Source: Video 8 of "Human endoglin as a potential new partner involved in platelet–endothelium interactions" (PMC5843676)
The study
The authors ask whether endoglin, a membrane protein of endothelial cells, has any part in how human blood platelets interact with endothelium, using coated surfaces, cultured cell monolayers and flow chambers.

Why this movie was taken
It is the CXCL12-treated member of a pair; Video 7 is the same assay without CXCL12, a chemokine that can activate integrins. Washed human platelets labelled with calcein (green) were perfused into a microfluidic channel (BioFlux) lined with a monolayer of human umbilical vein endothelial cells (HUVEC). They were left for 10 min without flow, then exposed to flow at 2 dynes/cm2 for 2 min. Flow runs from left to right. Single panel, fluorescence microscopy, 10x magnification. No stain is described for the HUVEC, and the orange line is not explained. There is no printed clock or scale bar; the frame interval, and which part of the assay the clip covers, are not stated.

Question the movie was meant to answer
With CXCL12 present, how do platelets on a HUVEC monolayer behave when exposed to flow?

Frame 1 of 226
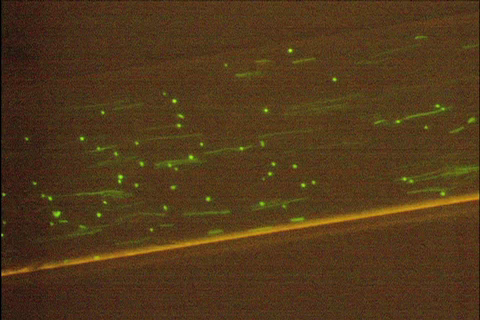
Washed human platelets are already moving under flow over a living endothelial surface, and some appear to be holding on to it. Calcein, retained in the cytoplasm of intact platelets, makes them visible; the HUVEC beneath are unlabelled, so neither their borders nor the continuity of the monolayer can be judged. The unexplained line is probably the channel's side wall, since platelet tracks run parallel to it and stay on one side.

Healthy endothelium normally repels platelets, releasing nitric oxide and prostacyclin, while integrins on resting platelets stay in a low-affinity state. In other work, CXCL12 acting through CXCR4 can shift integrins toward high affinity. Endoglin on the endothelial surface is a candidate partner because human endoglin carries an integrin-recognition RGD motif. The test is whether contacts formed during the static 10 min withstand drag at 2 dynes/cm2.

In this frame, many platelets are compact points, meaning they barely moved during the exposure and are probably attached. Others are drawn into streaks of differing length, as expected for platelets carried at different heights or slowed at the surface. A few larger spots may be pairs or small clumps. One frame cannot separate firm adhesion from slow rolling, nor show which receptors are engaged.

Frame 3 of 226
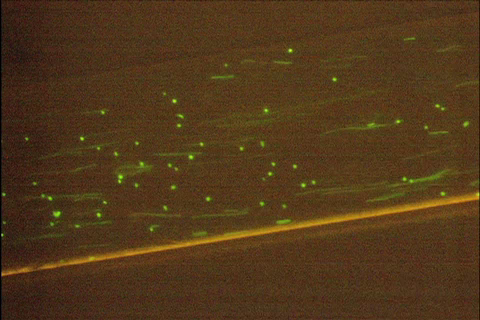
Many platelets are holding fast while others are carried over the surface. Dozens of compact platelets keep their positions between frames, including the closely spaced pairs, which supports attachment over fast rolling, although so short an interval cannot exclude slow creeping. Each is probably held by several bonds sharing the drag, formed before the clip began. Integrins primed by CXCL12 are one explanation, but this movie does not identify the receptor.

The free platelets give new streaks. Those near the side wall and toward the opposite edge of the stream advance least, as expected where fluid slows beside a wall, so their slowness need not mean binding. One larger spot shifts by only about its own width and may be a platelet or small clump creeping on weak bonds.

The traceable slow platelets move right to left, against the stated flow. Platelets in the untreated companion (Video 7) and in the BSA-coated channel (Video 4) do the same, so a mirrored view or a slip in the description is likelier than reversed flow here. The shear itself cannot be read from the movie.

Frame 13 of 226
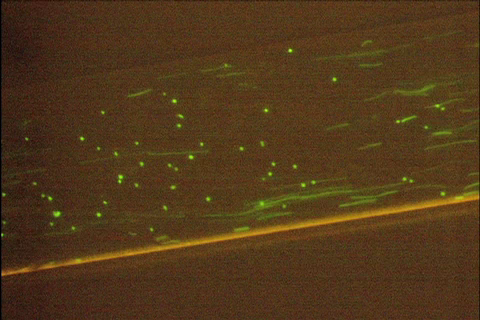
Two classes of platelet are separating: firmly held and briefly slowed. Nearly all the compact platelets seen earlier, singles and close pairs, keep their places while free platelets sweep past, so their bonds, probably integrin-mediated, are at least outlasting this drag. No passing platelet in the open stream clearly stops and stays, which suggests most of the attached population formed before the clip began rather than by capture from flow.

The larger creeping spot noted earlier leaves its place, lengthens and most likely becomes a short streak downstream. A second slow platelet also takes longer and longer steps, while a particle drifting along the side wall keeps an almost even pace. A general rise in flow is therefore less likely than loss of a weak hold, or lift into faster fluid. Another platelet near the wall does the opposite: a short streak at the start, it takes smaller and smaller steps until it barely moves, as expected if bonds form faster than drag breaks them.

Motion remains right to left. Because some frames repeat, frame number cannot give bond lifetimes or speeds.

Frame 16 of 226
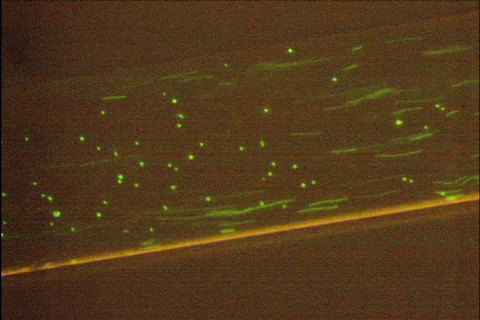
A moving platelet seems to have been caught, at least briefly, beside one that was already attached. The short-streaked platelet just upstream of a held one is gone, and a larger, brighter, compact body now sits at that site. A platelet still travelling at its earlier pace should have streaked during the exposure, so the newcomer probably slowed sharply or stopped; a pause or overlap remains possible. It may have bonded to its neighbour, for instance through active αIIbβ3 bridged by fibrinogen released from platelet granules, or to the endothelium alongside. Neither is resolved here. If it stays, it would be the first visible capture from flow and would qualify my earlier suggestion that attachment preceded the clip.

The other attached platelets, including the close pairs, hold their places with no clear detachment, while a slow platelet along the side wall advances without arresting. Only one new image separates these moments, so this adds little about bond lifetime.

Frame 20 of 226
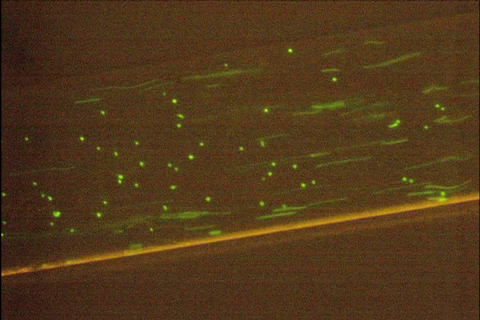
The platelet that paused beside a held neighbour has let go, so that contact was brief. The original platelet remains at its site as a compact body, while its partner now trails downstream as a short, bright streak that starts almost at the contact. The short streak suggests it is still moving slowly close to the endothelium. Its hold was probably a few short-lived bonds, or simply a collision that slowed it as it went around or over the neighbour; receptor identity is not visible. This corrects my last note: the event is not stable capture, and it no longer weakens the idea that most attachment came before the clip.

The neighbour withstood both the collision and the flow, and the other bright singles and pairs keep their places, consistent with several bonds sharing the load. One faint platelet near the side wall slips slightly downstream, while other slow ones there keep drifting without arrest.

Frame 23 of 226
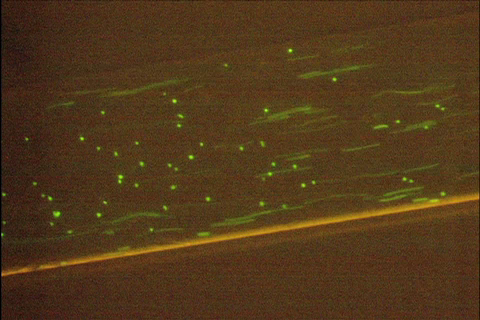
The platelet that paused beside its held neighbour is now fully free: a clear gap separates the two, and its streak is longer than in the last frame, so it is speeding up. It still covers less ground per exposure than most of the stream, and it remains bright and sharp, so it is probably travelling low over the endothelium, where fluid is slow or where brief bonds form and break. This supports a transient contact, although a simple collision would look similar.

The neighbour stays put, as do nearly all the other compact platelets. Several streaks pass across or close beside held ones without leaving a new arrested platelet. Attached platelets are therefore not visibly recruiting others here, perhaps because encounters are too short or their surfaces are not strongly adhesive.

The faint platelet near the side wall slips downstream again by about its own width, making creeping on weak bonds more likely. Its drifting neighbours keep an even pace, which suggests little change in flow.

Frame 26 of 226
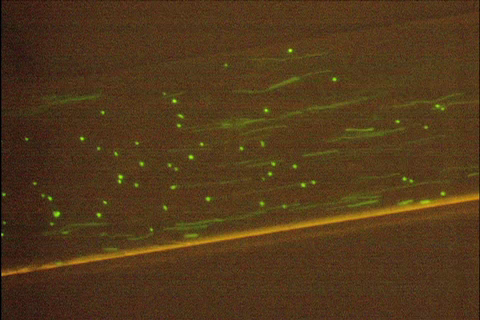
The platelet that broke away from its held neighbour is still accelerating: its streak is now about twice as long and dimmer, its light spread over a longer path, and it is approaching the pace of the slower stream. Platelets drifting along the side wall keep nearly the same step, so the change is probably local. It has likely shed its last bonds, or lifted slightly into faster fluid.

The attached population is unchanged. One held platelet that lay beneath a passing streak is still in place and alone, so the traveller neither dislodged it nor stuck; it may have passed above without touching. Firm adhesion therefore continues without visible recruitment.

The faint platelet near the side wall slips again by about its own width and now looks drawn out. Its hold may be failing, in contrast to neighbours that do not move, although overlap with nearby streaks makes its shape uncertain. Only one new image separates these moments.

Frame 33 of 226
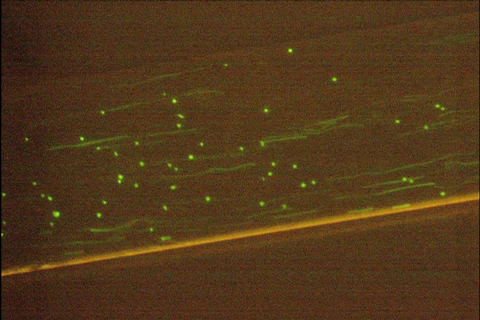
Firm adhesion continues without visible exchange between held and flowing platelets. The bright singles and close pairs remain at their sites, none detaches, and no passing platelet arrests, so their bonds are carrying the drag for the short time seen.

The platelet freed from its neighbour keeps gaining pace downstream, with a longer, fainter streak that now reaches another held platelet. That platelet has not moved; whether the two touch, or one passes above, cannot be told from this frame. Several platelets drifting along the side wall also take longer steps in the latest image, though one nearby does not. I earlier called the acceleration local; the latest part may instead reflect a brief rise in flow or uneven frame spacing, rather than loss of further bonds.

The faint creeping platelet near the side wall has slipped farther than before and dimmed. Its weak hold is probably failing, although lifting out of focus would also dim it.

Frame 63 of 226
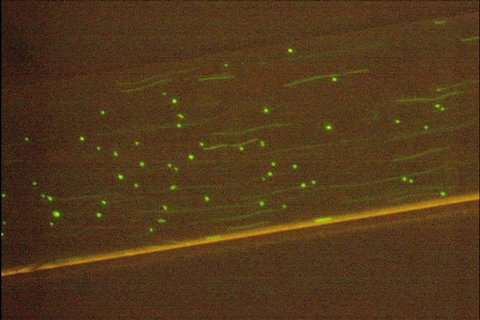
A platelet is captured from the open stream for the first time in this clip, so attachment there is not confined to contacts made before it began. A compact platelet appears soon after the last frame described, where there had been only passing streaks, and stays compact, but it slips downstream by about two to three of its own widths. It is therefore creeping, probably as bonds form at its front and break behind, and is not yet firmly arrested. It also brightens by roughly half soon after a streak abuts it, so a second platelet may have joined it or taken its place; settling into focus would look similar.

The attached population is not permanent either: one member of a close pair disappears while its partner stays, most likely released by drag, and a streak lies just downstream as it goes. Nearly all the others hold. Drifters along the side wall keep a similar average pace, which argues against slowed flow causing the capture. CXCL12-primed integrins could explain it, but the receptor remains unseen.

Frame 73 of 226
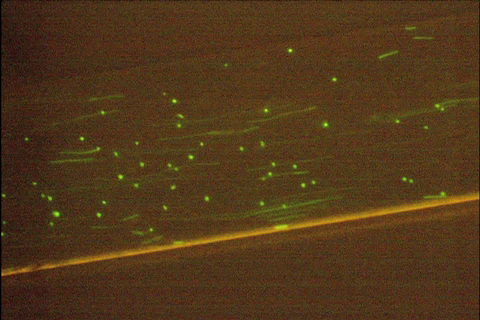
The newly captured platelet keeps its hold but has not arrested. It stays a bright, compact body and edges downstream by about its own width or less in small steps, as expected if bonds keep forming and breaking. It also slips sideways, away from the side wall and across the stream, so drag alone does not set its path; uneven bond sites or the relief of the endothelial cells beneath may be steering it. It remains a single body with no partner shed, which leaves open whether it is two platelets.

All the other attached platelets I can follow, including the close pairs, stay in place as streaks pass over or beside them, and no new capture is visible. A short-streaked platelet near the side wall probably moves in lengthening steps until it is hard to tell from nearby drifters, suggesting a weak hold lost or movement into faster fluid. Two drifters at different places along the wall shorten their steps by about a third, so rising flow cannot explain it; if flow eased across the channel, the lighter drag would also have helped the captured platelet stay.

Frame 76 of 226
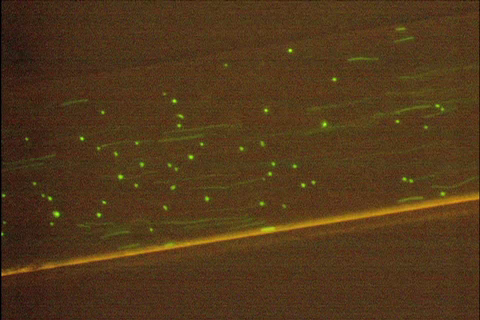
Adhesion is holding without visible gain or loss. The captured platelet still creeps, but it advances by only a fraction of its width, less than before, and a faint streak crosses its position without dislodging it or adding a lasting partner. Its bonds may be growing in number or strength toward arrest, for example as more integrins engage, but one short step could equally be a pause.

Two encounters show how selective retention is. A slow platelet that touched a held one beside the side wall moves on with a slightly longer step, and a faster one probably runs past a close pair; the held platelets stay put. Nearness to an attached platelet, even at low speed, is therefore not enough for capture here.

Near the opposite edge, one free platelet lengthens its step by about half while two neighbours keep pace, as do drifters along the side wall. It has probably entered faster fluid, since a general rise in flow would have sped up the others.

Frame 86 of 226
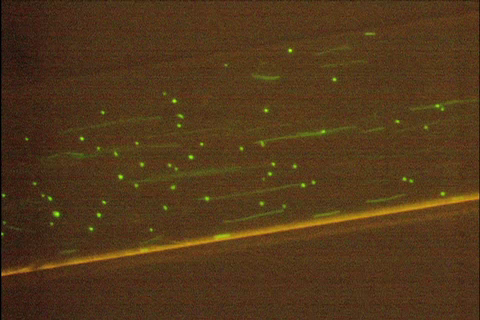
The captured platelet probably loses its hold after all. It first slips about its own width across the stream, now toward the side wall, and rests compactly. It then appears as a smaller, dimmer point from which a bright streak runs downstream, as expected if it let go during the exposure. A fainter streak also reaches it from upstream, so a passing platelet may have struck it and broken its few remaining bonds; simple overlap with that passer remains possible. My idea that its bonds were strengthening toward arrest is now weakened.

Elsewhere, a slow platelet on the side-wall side of the stream shortens from a brief streak to a bright, compact body only slightly downstream, a probable new capture. Drifters along both edges keep nearly even steps, so neither event is likely to reflect a general change in flow. Other held platelets remain in place, suggesting that recent contacts are less secure than established ones, perhaps because fewer bonds have formed.

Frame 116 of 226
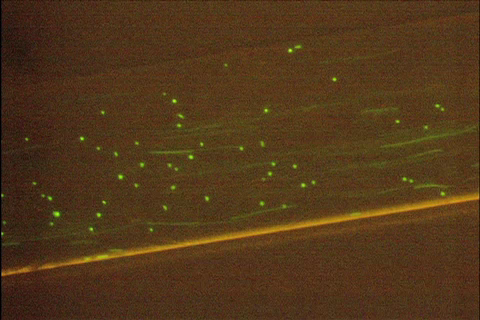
The longer-established contacts keep carrying the load, while the captured platelet's weak hold has ended: its site is empty, confirming release rather than overlap with a passer. Its stay was transient, unlike that of every other compact platelet I can follow, including the close pairs and those on the side-wall side where the latest probable capture lay. That capture therefore seems to be lasting so far.

One free platelet probably runs past a held pair and then a single held platelet, bending its path slightly but keeping a fairly steady pace, so neither encounter visibly slowed it. A denser group streaming along the side-wall side also leaves no arrested platelet. Supply is thus not what limits capture here; forming bonds quickly enough probably is.

A slow platelet following the opposite edge now lies close to a held one, but it is still streaked and has not stopped.

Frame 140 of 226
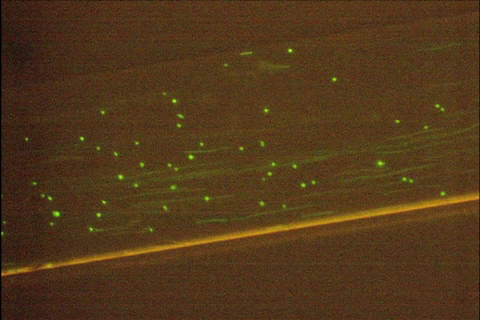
Attachment again outlasts the flow almost everywhere, and one more platelet may just have been caught. A bright, compact body appears in the open stream, upstream of a loose group of held platelets, where a streak had been arriving just before. The incoming platelet has probably slowed sharply as its first bonds formed, but it has been seen only at this one moment. The earlier capture in the open stream failed, so this one could also be a pause.

The slow platelet following the opposite edge reaches its held neighbour, lies alongside it, then passes on downstream. Its steps are nearly equal before, beside and just beyond the neighbour, and lengthen only later, so the encounter put no measurable brake on it; any bonds were too few or too brief to matter. Near the side wall, a slow streak meets the platelet captured there earlier and also leaves nothing behind.

The established platelets I can follow, including the close pairs, remain, except that one at the downstream margin of the view has faded and may be leaving. Low speed and contact therefore still do not guarantee retention here, whereas the older contacts probably share drag across more bonds.

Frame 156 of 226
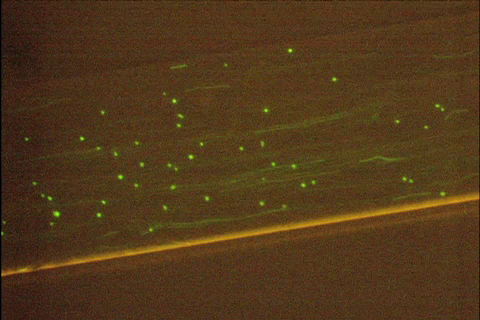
Drag is now outlasting some contacts, both recent and established. The newly caught platelet edges downstream by about its own width and then its site empties, with a bright streak a short way downstream that is probably the same platelet leaving. Its first bonds were evidently too few or too brief, so this was another pause rather than arrest.

Near the side wall, the platelet captured there around frame 86 also goes: a streak runs up to it, it becomes a short hooked streak, then its site is empty as a streak appears downstream. It had resisted flow without moving, so a collision probably broke a hold that drag alone had not. In a small group mid-stream, one long-held member slips by a fraction of its width and then disappears, while its two neighbours stay. The one at the downstream margin is also gone, released or slid out of view. Established contacts usually last but can fail.

Most others, including the close pairs, hold firm. A slow platelet passes close to a held one near the opposite edge without stopping, and its steps lengthen by about 40%, so a rise in flow may have added to these losses; lift into faster fluid would look similar.

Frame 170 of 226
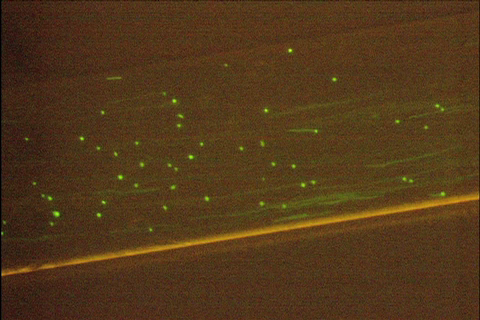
A flowing platelet briefly grips the endothelium and then lets go, the third capture in the open stream to fail. Well away from any held platelet, it first appears as a bright, short body at the end of a faint approach track, as expected if it braked sharply. It creeps about its own width, then shows as a compact point with a streak running downstream, so it probably dwelt and departed within one exposure. With no neighbour touching it, the endothelium itself probably supplied the brake, through a few bonds broken by drag, though overlap with another platelet remains possible.

Every established platelet I can follow stays put, including the survivors of the recent losses, so those losses have not become a wave of detachment. The slow platelet along the opposite edge keeps an even step, arguing against a flow surge causing the release. A dense group streams past held platelets along the side wall, again leaving none arrested so far.

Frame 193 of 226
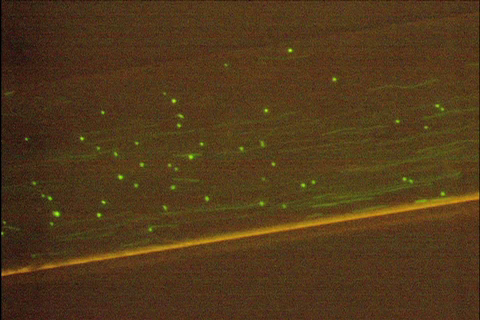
Drag has now freed another platelet that had been holding, while most of the attached population still resists it. In mid-stream, the upstream member of two neighbouring compact platelets first draws out slightly, then its site empties and a short streak appears just downstream, probably the same platelet leaving slowly as its last bonds fail. It runs toward the other platelet without staying there, and that one remains firm. The recently captured platelet in the open stream is also gone, confirming that capture failed.

Beside the side wall, a passing platelet appears to pause against a held one: two bodies lie together across successive images, then only one remains. It was probably retained by brief platelet–platelet or platelet–endothelium bonds, though slowing against an obstacle is possible.

The slow platelet along the opposite edge keeps nearly even steps, so a sustained flow surge is unlikely to explain these losses. Dense traffic still leaves no new lasting arrest, so attachment is durable for most platelets but slowly eroding rather than growing.

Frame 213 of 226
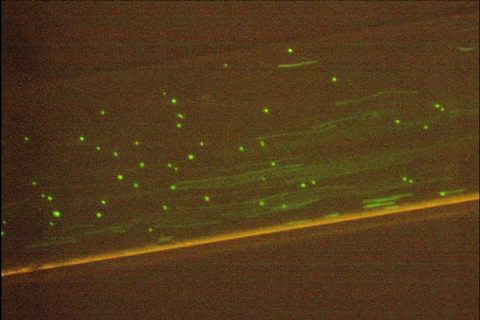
The attached population takes no visible loss in this interval: every compact platelet I can follow keeps its site, including the survivors of the recent detachments. I called the attachment slowly eroding, but the losses look sporadic. Weaker contacts may already have failed, leaving platelets that share drag across more bonds, though so short an interval cannot show that.

One encounter near the side wall shows contact without retention. A free platelet runs up to a held one, its streak shortens as it passes around or over it, then lengthens again downstream, while the held platelet stays. Brief bonds could brake it this way, but so could an obstacle alone.

Traffic thins, then returns as a dense group, and neither phase leaves an arrested platelet. A newcomer passes a held platelet near the opposite edge with a somewhat shorter step. The side-wall drifter's steps shorten too, so a slight fall in flow is possible; even so, no capture follows.

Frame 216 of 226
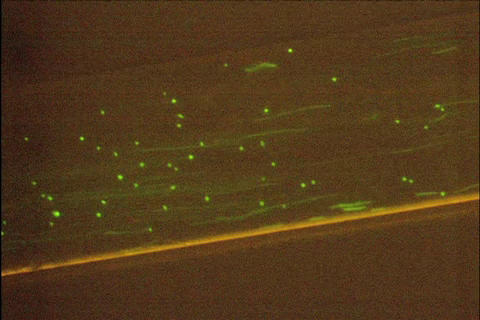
Firm adhesion again holds without visible gain or loss: every compact platelet I can follow, singles and close pairs alike, keeps its site as the dense group moves on downstream and leaves no arrested platelet in the space it clears. That space makes the test cleaner, since few streaks now hide the endothelium there.

Near the side wall, a free platelet that lay just upstream of a held one now lies just downstream, with a similar streak length. It passed without visible braking, so any bonds formed were too few or too brief to matter, or it travelled just above. One held platelet farther downstream looks dimmer and irregular; the streak that crossed it has gone, so loss of overlap is likelier than detachment.

The slow platelet near the opposite edge has a shorter, kinked streak, and the side-wall drifters' streaks shorten too. A slight fall in flow therefore remains possible, yet still no capture follows. Only one new image separates these moments.

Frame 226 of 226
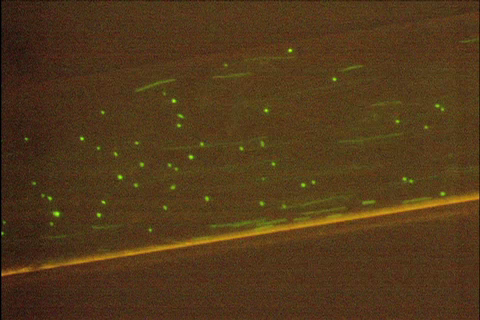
The attached platelets hold to the end of the clip: every compact one I can follow, including close pairs and the dim or irregular bodies, is still at its site, so none of the last interval's changes was a detachment. As the mid-stream traffic thins further, it leaves no arrested platelet behind.

The slow platelet near the opposite edge passes beside a held one and continues well downstream. Its steps change about in proportion with those of the side-wall drifters, so contact, if any, did not visibly brake it. Streaks in both places lengthen again, so the slight fall in flow I suspected was not sustained. One short, bright streak beside the side wall marks a slow platelet, but it is not a capture.

Overall, most attached platelets resist flow, with a few losses and mostly failed captures. Strong bonds probably formed before the clip, perhaps through CXCL12-primed integrins; attributing them to CXCL12 needs Video 7, and to endoglin, blocking tests.

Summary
Platelets stay on endothelium under flow only if their bonds together withstand drag. Calcein shows the platelets; the HUVEC and receptors are unseen. There is no clock and many images repeat, so times are frame numbers, not seconds.

From frame 1, about 52 compact platelets are attached while others stream past, right to left, against the stated direction; Videos 4 and 7 run the same way, so the view is probably mirrored or the description wrong. Near the side wall, one platelet brakes, creeps and leaves (frames 1–33), and another pauses beside a held neighbour (frames 16–26) farther out in the stream. Captures in the open stream, the first described at frame 63, creep or pause and then fail (frames 86, 156 and 170–193). The wall-side capture seen at frame 86 held without moving until about frame 140, then left as another platelet reached it.

Three established platelets are lost in view, a pair member by frame 63 and others by frames 156 and 193; a fourth, at the downstream margin, is gone by frame 156. The remaining 48, about nine in ten, are still at their sites at frame 226, and no site is new. Older contacts probably share drag across more bonds.

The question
With CXCL12 present, most platelets already attached to the HUVEC surface resist flow, a few detach, and those caught from the stream do not stay. Frames 1, 23, 76, 156 and 226 show the persistent population; frames 63–86 and 156–193 show failed capture and loss.

In Video 7, without CXCL12, only about 26 platelets are attached in its one field, and I see no net loss of these through its clip. The visible difference is therefore how many platelets are attached, not better holding during the clip. This fits CXCL12 favouring attachment or earlier survival, but single fields differ by chance, and neither clip gives the number before flow, the elapsed time or the actual shear. Retention over the full 2 min cannot be calculated, and replicates are needed. Nothing here identifies integrins or endoglin; a later review by endoglin researchers assigns endoglin a role in platelet resistance to detachment through αIIbβ3 (PMC6363663).

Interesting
First, new contacts fail while most old ones last. Bonds may need static time to accumulate, or only the strongest starting contacts survived earlier flow. The wall-side capture shows that a recent bond can resist drag for a while and still be lost in a collision. I am fairly sure of the pattern, not the cause. Varying the static period and recording from flow onset would separate these.

Second, attached platelets recruit no lasting partners despite many passages and brief pauses (frames 16–26, 193, 213). They may be adhesive toward endothelium without being fully activated, or washing may have left too little fibrinogen to bridge them. One slow platelet even passes a held one near the opposite edge without changing pace (frames 116–140). I am confident about recruitment, unsure why. Test with P-selectin and PAC-1 staining, added fibrinogen and αIIbβ3 blockade.

Third, small downstream slips may warn of release. Three of the four lost platelets first shifted by a fraction of their width, whereas only about three of the 48 survivors shifted as far. Slips looked step-like, as expected if a few bonds break and the rest take up the load; movement of the endothelial cell beneath is another reading. Flow was also uneven: drifters slowed by about a third around frames 63–73, and one at the opposite edge more than doubled its step between about frames 130 and 156, when several losses occurred. My confidence is moderate for the slips and low for the link to flow, because the events are few. Timed, higher-magnification tracking with labelled HUVEC borders and recorded pressure would test both.

